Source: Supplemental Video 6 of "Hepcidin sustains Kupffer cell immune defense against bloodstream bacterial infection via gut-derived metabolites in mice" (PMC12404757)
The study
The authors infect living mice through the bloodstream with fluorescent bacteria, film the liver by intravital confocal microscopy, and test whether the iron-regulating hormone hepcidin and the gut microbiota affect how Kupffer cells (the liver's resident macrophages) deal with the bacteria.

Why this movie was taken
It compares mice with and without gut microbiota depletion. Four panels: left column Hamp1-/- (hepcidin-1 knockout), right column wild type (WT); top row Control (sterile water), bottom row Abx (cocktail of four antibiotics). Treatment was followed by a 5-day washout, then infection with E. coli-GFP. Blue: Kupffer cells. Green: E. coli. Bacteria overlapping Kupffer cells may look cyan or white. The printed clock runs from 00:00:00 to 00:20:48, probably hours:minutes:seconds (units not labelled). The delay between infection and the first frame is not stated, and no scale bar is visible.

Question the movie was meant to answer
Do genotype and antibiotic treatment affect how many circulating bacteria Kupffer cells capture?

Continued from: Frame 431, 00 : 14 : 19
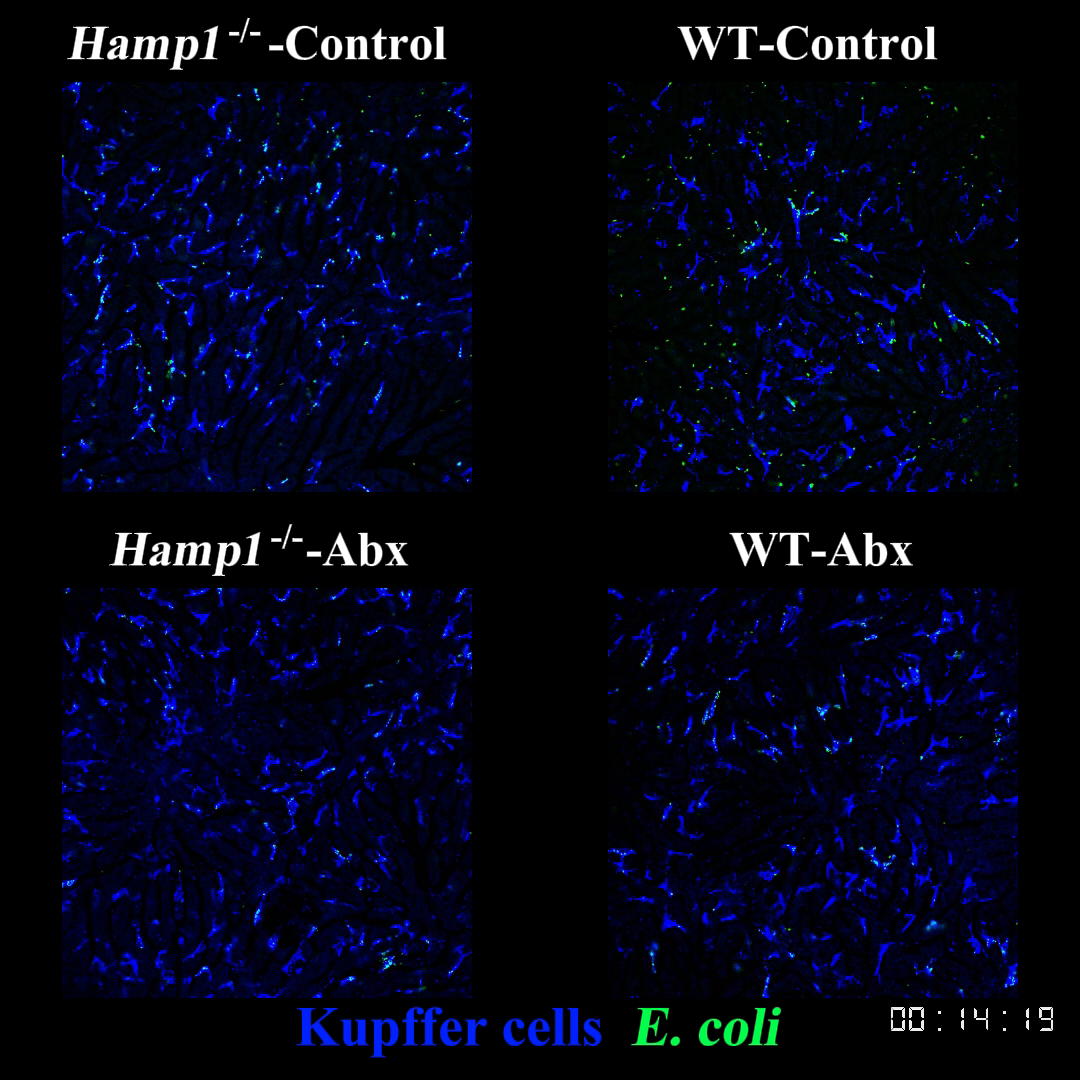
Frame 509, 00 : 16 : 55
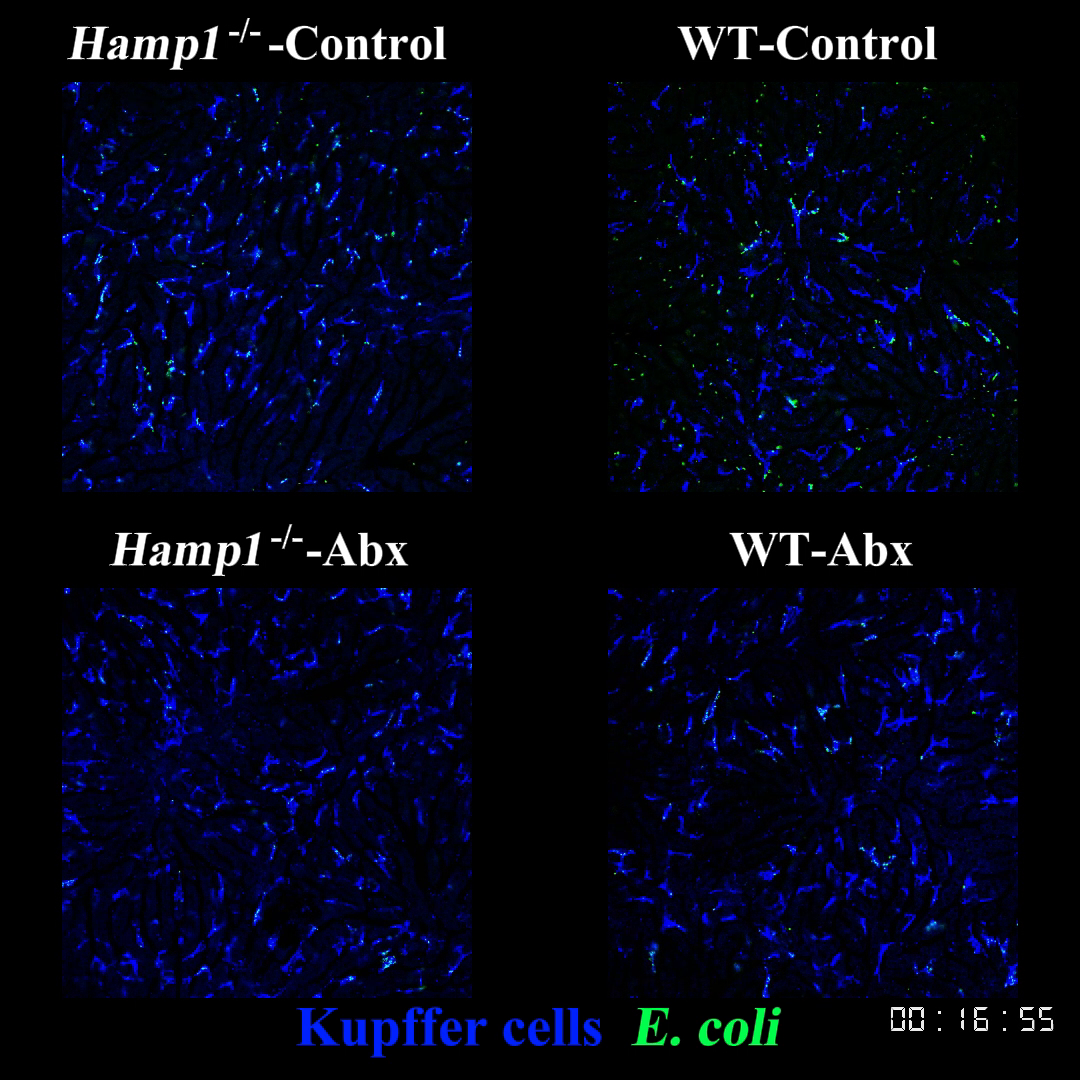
Kupffer cells in Hamp1-/--Control retain E. coli firmly: nearly all the spots they held at 09:07, after the surge, are still in place almost eight minutes later. This strengthens the case for firm binding, probably with uptake, even without hepcidin.

WT-Control keeps exchanging bacteria. The number of spots on Kupffer cells is level, but their total signal rises by about a tenth as clusters thicken on cells already loaded; the central cell peaks and then begins to lose bacteria, while a neighbour of the chain-bearing cell gains. Kupffer label dims slowly and evenly, probably by bleaching, so it does not explain these separate rises and falls. Around 15:25 a long curved bacterial signal lies beside one Kupffer cell in a single image and is then gone, as expected of something carried past. Supply has not run out here; weak retention, local flow or attachment elsewhere could limit net gain.

The Abx livers have almost no free bacteria, and their held bacteria are dimming: by about a tenth in WT-Abx, with clusters in place, and by another fifth in Hamp1-/--Abx, where signal is now less than half its peak and some spots are no longer visible. Quenching, degradation, bleaching or drift remain possible, so killing is unproven.

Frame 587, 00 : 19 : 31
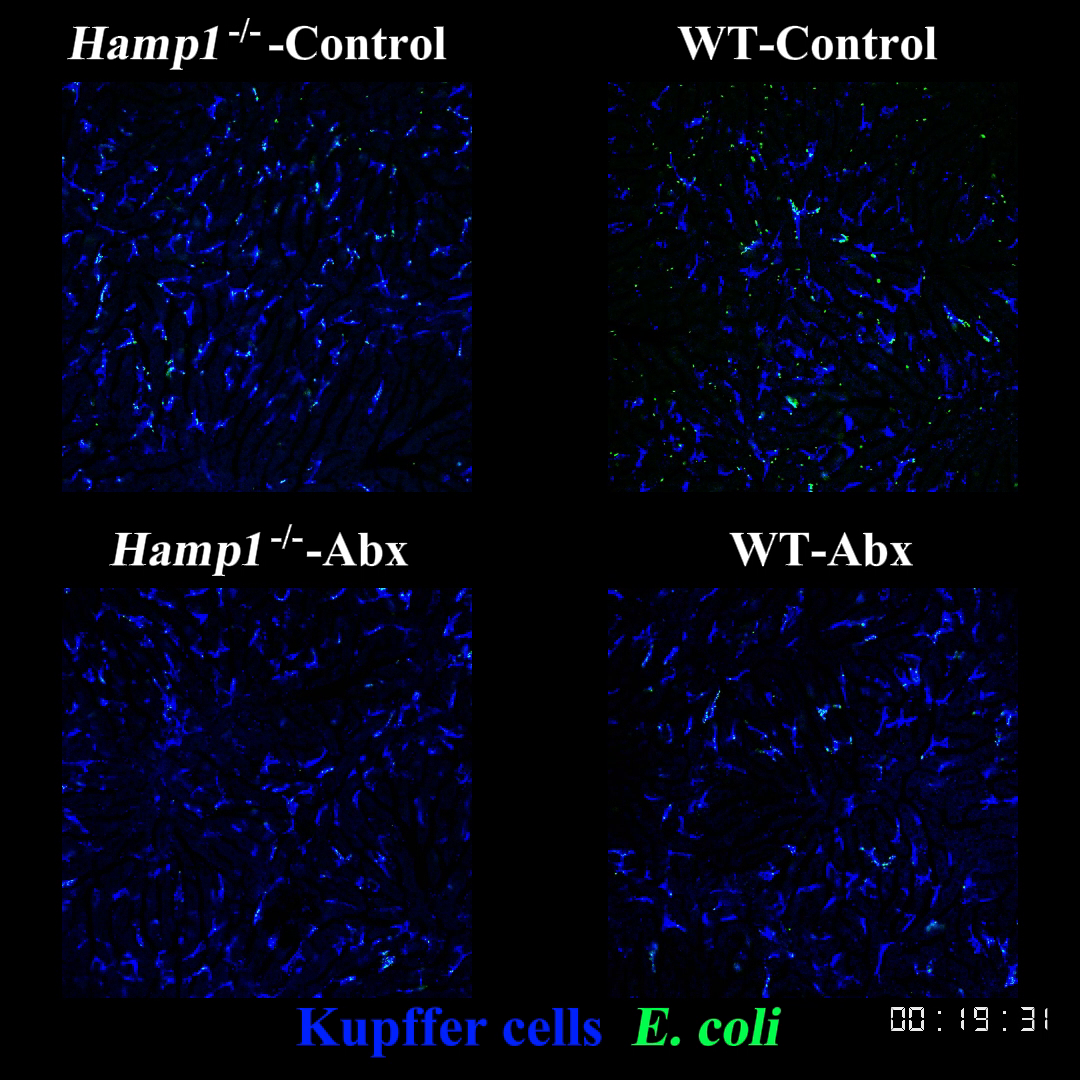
Kupffer cells add almost no net bacteria in any of the four livers, but for different reasons. In WT-Control arrivals and losses balance: the central cell loses about a quarter of its bacterial signal by about 18:15 and regains it by 19:31, while other cells rise and fall at different times. Such unsynchronised changes on cells with constant outlines fit bacteria detaching and being replaced. Brief streaks in the sinusoids around 17:19 and 18:15 show that some are probably still being carried by blood, while others off Kupffer cells keep their places, as if held by endothelium or unseen cells.

Hamp1-/--Control cells keep their widely distributed load, and WT-Abx its main clusters, both about a tenth dimmer. In Hamp1-/--Abx fading is general: nearly a quarter of the remaining signal goes in this interval. With almost no free bacteria, nothing replaces it.

My earlier suggestion of faster clearance after microbiota depletion now looks weaker: the Abx fields have few free bacteria but no clear excess on Kupffer cells, so lower delivery, or clearance before or outside these fields, fits at least as well. Single fields cannot separate these from genotype or treatment effects.

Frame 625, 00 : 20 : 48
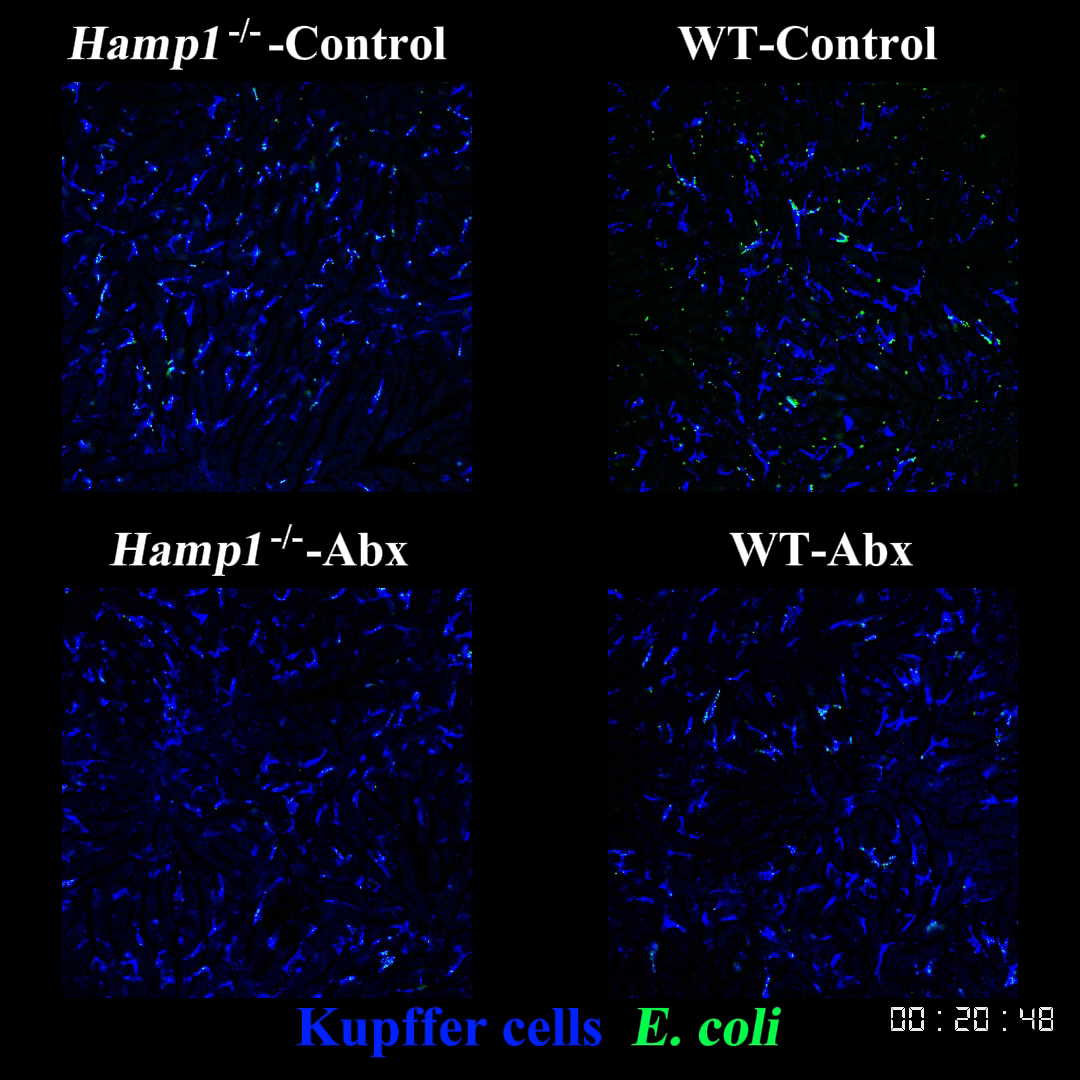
Kupffer cells end the recording with no clear net capture. In WT-Control the cell next to the chain-bearing one looks fuller, while the chain-bearing cell itself holds slightly less; outlines are unchanged, so bacteria are still being gained and lost there. Many still lie off Kupffer cells, several in fixed places.

The fields finish with different distributions. Hamp1-/--Control bacteria are spread over about 60% of Kupffer cells, with few left free. WT-Control bacteria sit on about 30% of cells, a tenth of the cells carrying over half of them, and many lie outside. The Abx livers both have bacteria on just over a third of their cells and almost none free, but they are not alike in course: WT-Abx keeps most of its clusters with moderate dimming, whereas Hamp1-/--Abx has lost about 70% of its peak bacterial signal and over half its visible spots. Its Kupffer label has fallen far less, so bleaching of the whole field alone is unlikely to explain this; quenching or degradation of ingested bacteria is plausible, with some drift or detachment.

A microbiota-dependent effect of hepcidin could contribute to these differences, but so could unequal delivery, time since infection or local anatomy, and testing it needs counts across several mice. Uptake is probable and killing unproven.

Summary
Kupffer cells act as fixed traps in the liver sinusoids, while blood carries E. coli past them. At 00:00 bacteria were present in all four livers, but only Hamp1-/--Abx already had many on Kupffer cells (about a quarter of cells loaded, against under a tenth elsewhere). By 01:39 clusters were forming fastest in WT-Abx. By 03:55 many cells in both Abx livers were loaded, and clusters had stayed in place for over two minutes despite flow, which indicates stable adhesion. WT-Control cells added rows of bacteria along their processes, mostly on cells already in use. Hamp1-/--Control cells began gaining after about 05:00 and fastest from 06:45 to 08:30, reaching about 60% of cells; steady Kupffer outlines argue against a focus shift, and free bacteria did not visibly surge.

Afterwards the livers diverged. Hamp1-/--Control held nearly all its bacteria. WT-Control cells turned theirs over: roughly a quarter to a third of the spots held near 09:00 to 12:00 had vanished by the end, abruptly and one at a time, while new ones arrived from many still free. WT-Abx dimmed moderately. Hamp1-/--Abx faded steadily from about 06:00 and lost about 70% of its signal. Few bacteria stayed free except in WT-Control. Uptake is probable, and killing is unproven.

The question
The movie answers this only partly. At 03:55 fewer Kupffer cells were loaded in Hamp1-/--Control (about 18%) than in WT-Control (28%), WT-Abx (36%) or Hamp1-/--Abx (43%). From 09:07 the order reversed: about 60% in Hamp1-/--Control, 27 to 30% in WT-Control, and about 40% in WT-Abx and 45% in Hamp1-/--Abx, the last falling as it faded. The loaded share therefore differs less between genotypes after antibiotics than in controls, as a microbiota-dependent genotype effect would predict, but here the late control difference favours Hamp1-/-. That is opposite to a companion movie of the same study without antibiotics (Supplemental video 2), in which WT cells load far more heavily than Hamp1-/- cells. With one field per condition, unequal starting points and unknown delivery, these fields cannot establish a genotype or treatment effect; that needs counts across mice matched for time since infection.

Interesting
First, Kupffer cells load very unevenly: in WT-Control and WT-Abx a tenth of the cells carry over half of the bacteria on Kupffer cells, beside empty neighbours, whereas Hamp1-/--Control ends up much more evenly loaded. The pattern is certain, its cause is not. Local flow or receptor level could set it; tracking fluorescent beads for flow while staining complement receptors such as CRIg in the same field would separate them.

Second, WT-Control Kupffer cells exchange bacteria while Hamp1-/--Control cells keep theirs, and some WT-Control bacteria stay put away from visible Kupffer cells. I am moderately sure of both. Weaker adhesion, faster flow or crowding could cause the exchange, and endothelium, neutrophils or Kupffer cells out of focus could be the other holders; fast z-stacks with flow, endothelial and neutrophil labels would show where the lost bacteria go and what holds the rest.

Third, bacterial signal in Hamp1-/--Abx fades in place from about 06:00, much more than in WT-Abx, while Kupffer outlines persist and their label falls far less. The fading is certain. Phagosome acidification or killing is a plausible cause, favoured if these bacteria were caught earlier, but bleaching, drift and some detachment may add to it; pH-resistant and pH-sensitive reporters, z-stacks and viable bacterial counts would test it.

